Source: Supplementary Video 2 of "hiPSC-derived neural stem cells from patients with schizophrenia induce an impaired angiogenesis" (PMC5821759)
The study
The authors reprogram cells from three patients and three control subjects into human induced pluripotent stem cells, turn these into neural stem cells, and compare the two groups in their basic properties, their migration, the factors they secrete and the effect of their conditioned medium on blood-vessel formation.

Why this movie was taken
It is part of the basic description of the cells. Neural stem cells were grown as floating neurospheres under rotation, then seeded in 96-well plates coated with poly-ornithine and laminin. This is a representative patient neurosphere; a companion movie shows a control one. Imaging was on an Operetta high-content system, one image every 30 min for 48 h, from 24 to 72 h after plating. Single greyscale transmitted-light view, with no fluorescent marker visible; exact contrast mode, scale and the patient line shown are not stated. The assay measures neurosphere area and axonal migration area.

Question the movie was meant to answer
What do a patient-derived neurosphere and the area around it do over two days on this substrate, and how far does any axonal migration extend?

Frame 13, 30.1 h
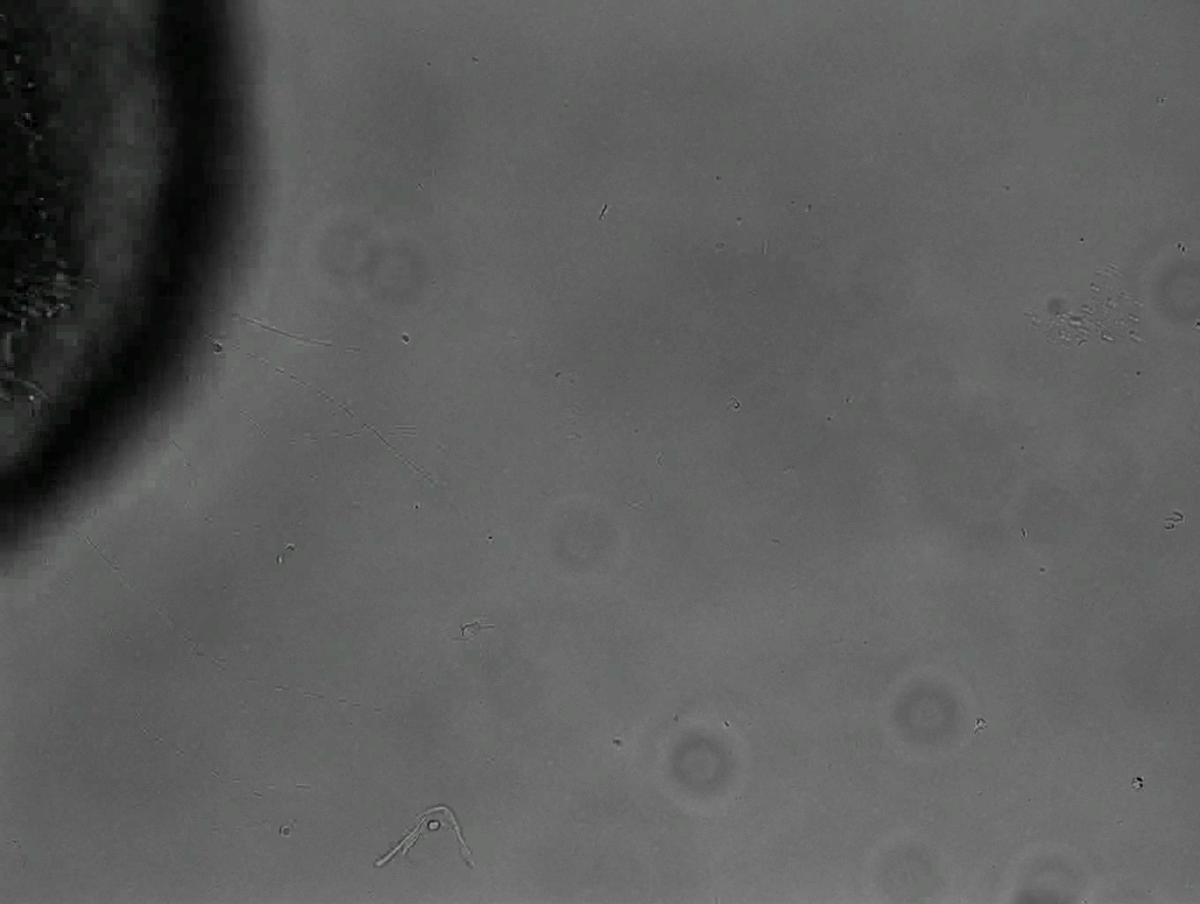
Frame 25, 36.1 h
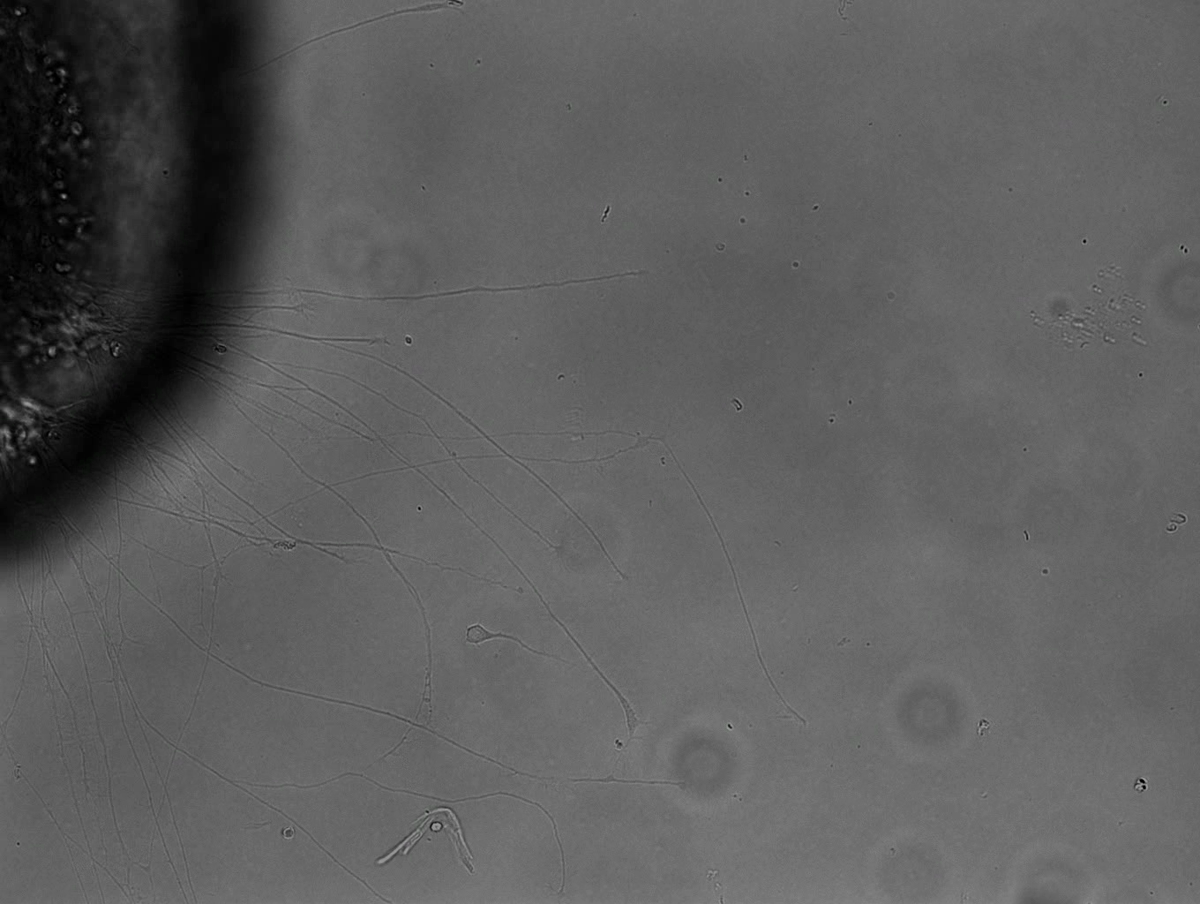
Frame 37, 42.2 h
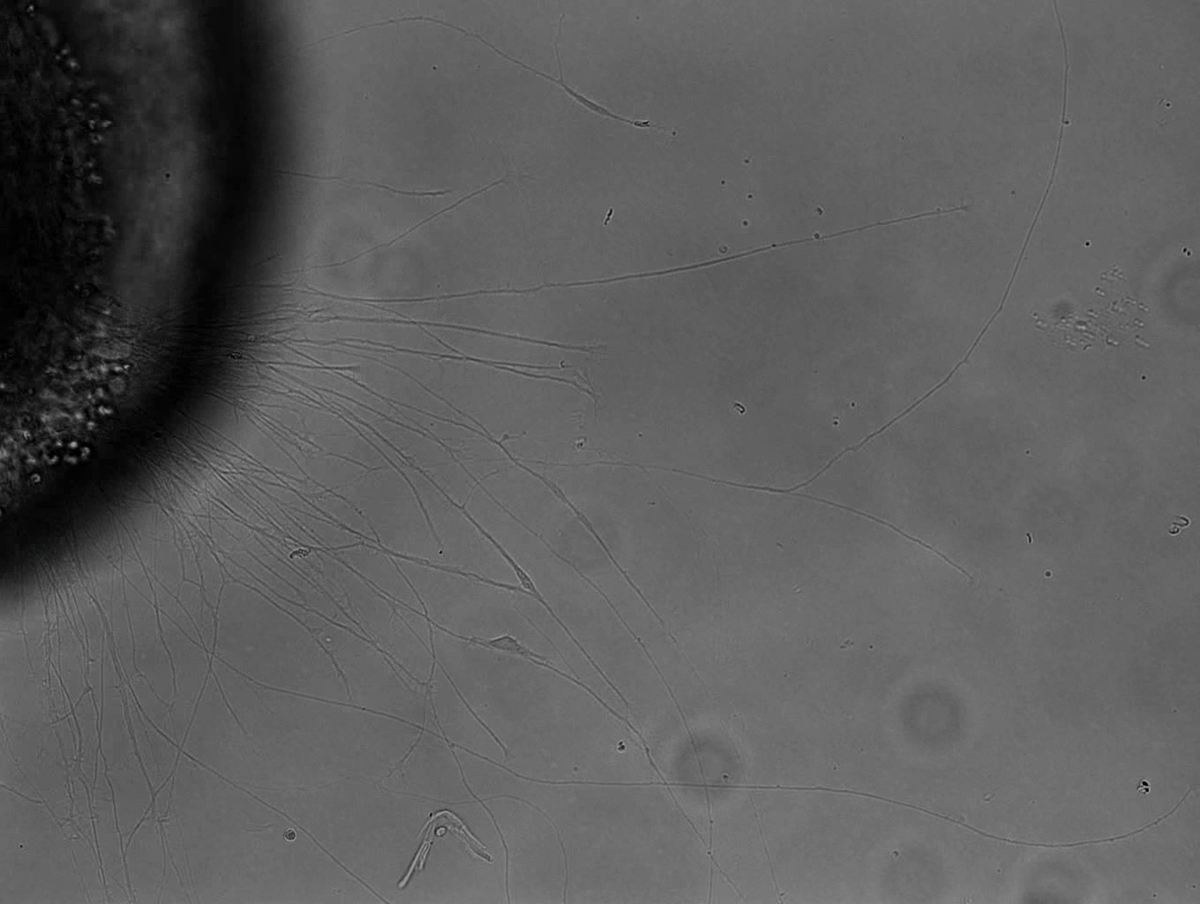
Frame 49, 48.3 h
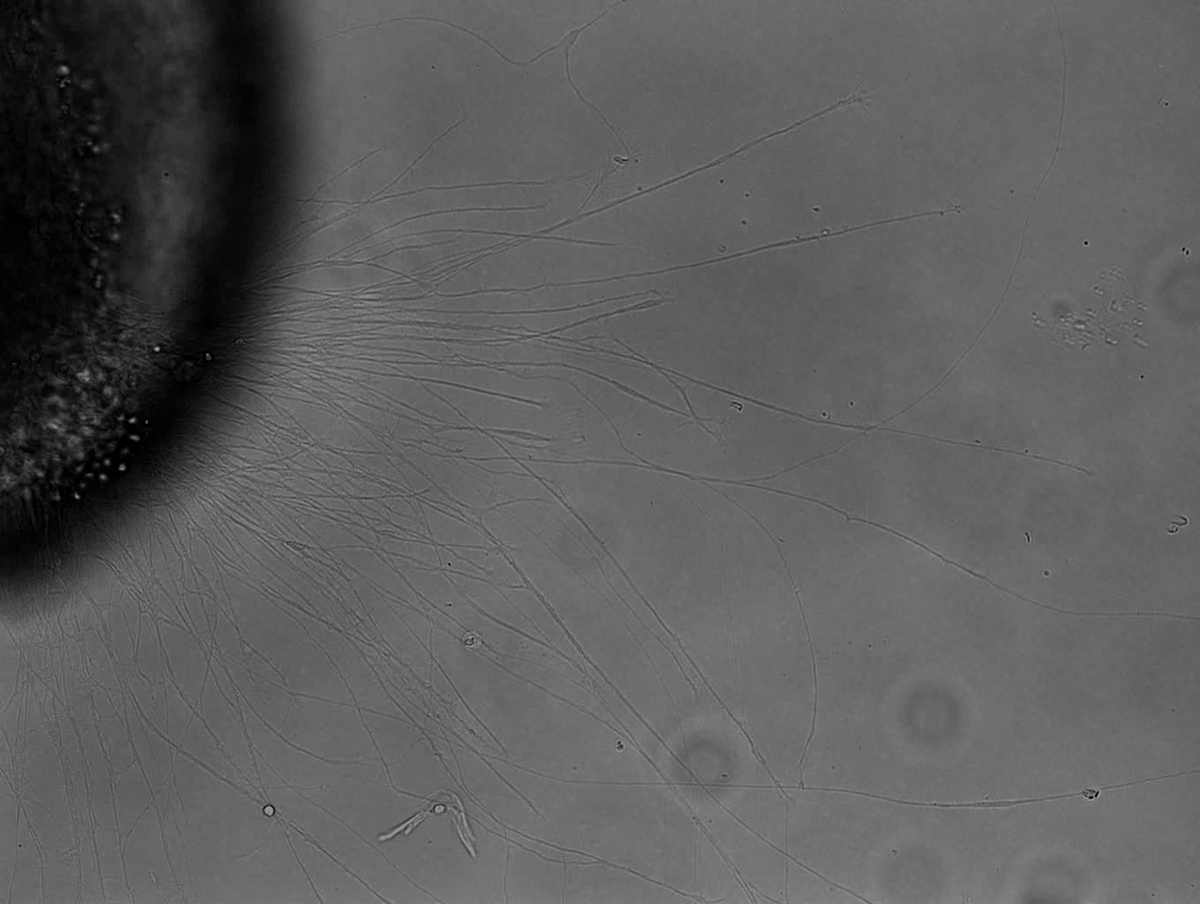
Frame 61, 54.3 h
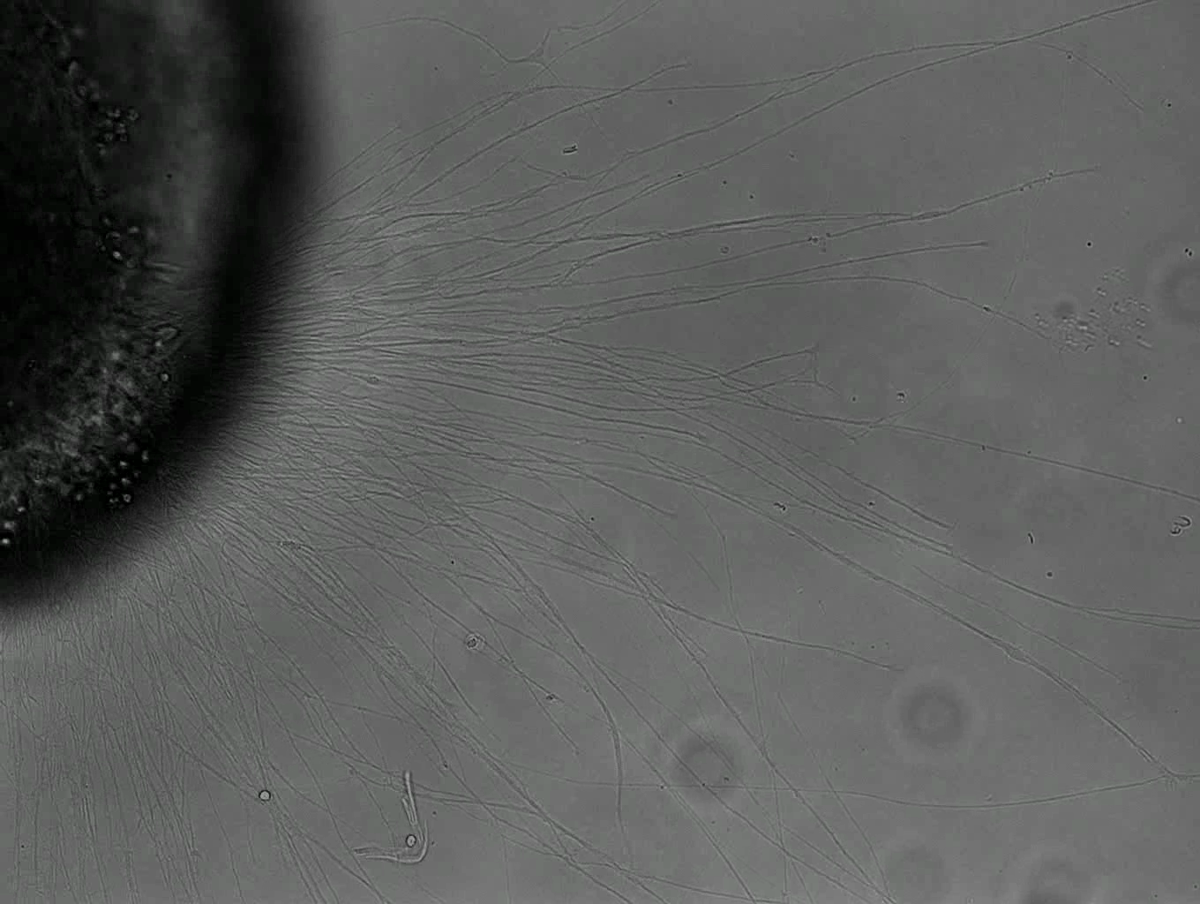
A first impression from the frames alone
A stationary particle is carried back toward the sphere once a neurite tip reaches it. In the close-ups a small dark particle keeps its place from 24 to 36 h. At 36.1 h a neurite tip lies just short of it; by 37.6 h the tip and particle coincide and the particle has shifted inward; by 38.7 to 40.2 h it lies roughly a tenth of the field's width nearer the sphere, where it stays until at least 44 h. The notes do not describe this event. Growth cones are known to couple surface cargo to rearward actin flow and can also tow it while retracting. The long run along the shaft suggests a retracting tip or surface transport beyond the cone. Neighbouring neurites keep advancing, which argues against general fluid flow.

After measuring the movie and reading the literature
Retracting neurite drags debris back toward the sphere
A speck of debris that had not moved for 13 hours was touched by the tip of a growing neurite and then went back toward the cell sphere together with that neurite as it withdrew; four other specks followed in the same movie were moved by neurites in various directions.

The event is real, and the frames favour one of the two mechanisms the first reader proposed. The tests that would prove it, faster imaging with labels, beads and inhibitors, cannot be run here. A dark particle on open laminin stays at about (408,339) until frame 27, 37.1 h, moving only with the stage. A thick straight neurite grows toward it, is about 20 px short at frame 25 and touches it at frame 26. At frame 27 the tip has drawn back a little, with the particle still in place. The particle then goes to x=377, 321, 289, 274, 266 and 262: about 145 px, 12% of the field's width, toward the sphere. Two static spots stay within about 5 px.

The end of the neurite moves back just behind the particle, about 397 to 355-364 to 326, and by frame 30 the thick shaft is gone. So a retracting neurite, not transport along a lasting one, best explains the main part of the run. New tips then pass the parked particle. The link is unseen; a filopodial tether is inferred. Three things count against or limit this: the delay at frame 27, the last 27 px after the shaft is lost, and a neighbouring neurite, not touching the particle, that shortened in the same frames. The last corrects the first reader and argues that contact was not the trigger.

A second particle at (1143,783) rests for 38 frames, is caught by a tip, goes outward and out of view, is at x=984 by frame 45 after that neurite has collapsed, and goes outward again as it regrows. Thus 2 of 5 displaced particles examined show return with a retracting neurite. The other three do not: one is pushed outward by a tip, one is shifted onto a crossing, one moves inward, partly out and in again along a thin process and may be surface transport. In the control, two particles are moved by neurites, none by a clear retraction tow, and many never move. Nothing here separates patient from control.

The source text and legends mention only core and migrating area; the pictures of Supplementary Fig. 1 were not opened. The physics is known: retracting filopodia pull sealed beads from an optical trap, and vesicles move both ways along neurites. What is left is a clear long-range example in human neurites, of modest interest.

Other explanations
(1) Surface transport along a lasting shaft, or retrograde actin flow beyond the cone, about 12% as main driver in A: against, the thick shaft on A's path shortens and disappears with the particle; for, a thin line remains beside A at frame 30, and slow late movement follows. It fits other cases better: E (619,742) goes inward to about (568,702) at frame 58 with a thin process on both sides, then partly out and in again, and B at frames 47-56 moves outward on a shaft that extends past it. (2) Fluid flow or drift, about 3%: two static spots stay within 5 px and the path follows the neurite; but a pair of specks appears at about (340,308) only in frame 31, so loose debris does drift through. (3) Two different particles, about 3%: one spot per step and none left at x=408; against identity, contrast falls from -35 to -24 and the shape changes from oval to bean-like by frame 30. (4) Self-moving cell or fragment, about 2%: long rest, start only after contact. (5) Contact-triggered retraction is a separate cause question, not testable: one case, an untouched neighbour also shortened, and B's tip went forward after contact.

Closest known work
Nearest: PMC3749134 (opened by passages): rat hippocampal and DRG growth cones; filopodia often seal on a silica bead and pull it out of the optical trap when they retract, about 5 pN. Same: a retracting growth-cone structure pulls an attached particle. Differs: single filopodia and brief; here a whole neurite over 3 h, human cells on laminin. PMC8275823 (opened by passages): large astrocyte vesicles move anterograde, retrograde or both along neurites through surface receptors and actin; close to E and late B. PMC4493769 (opened by passages): review of retrograde flow, clutch and adhesion beads; cites Lamoureux 1989, growth cones pull. Abstracts only: PMC5299216, PMC2034605, PMC4713067, PMC6946565. Left as new: only the long range and the out-and-back trip of B in this cell type.

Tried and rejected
Drift and bulk flow. Particle swap. A rule that contact pulls inward: rejected. First move was inward in 3 of 5 (A, D, E) and outward in 2 of 5 (B, C): C (419,508) is pushed outward ahead of an advancing tip at frames 36-37; D (287,834) is shifted onto a crossing of two neurites at frames 42-43 and then partly back. Many control particles stay put for all or most of the movie, such as (332,501) and (566,265). Control close-ups in checks gave no readable retraction tow. Patient versus control: not testable, one sphere each at different stages of outgrowth. The first spot tracker returned nothing and was redone. The automatic tip follower was only partly reliable.

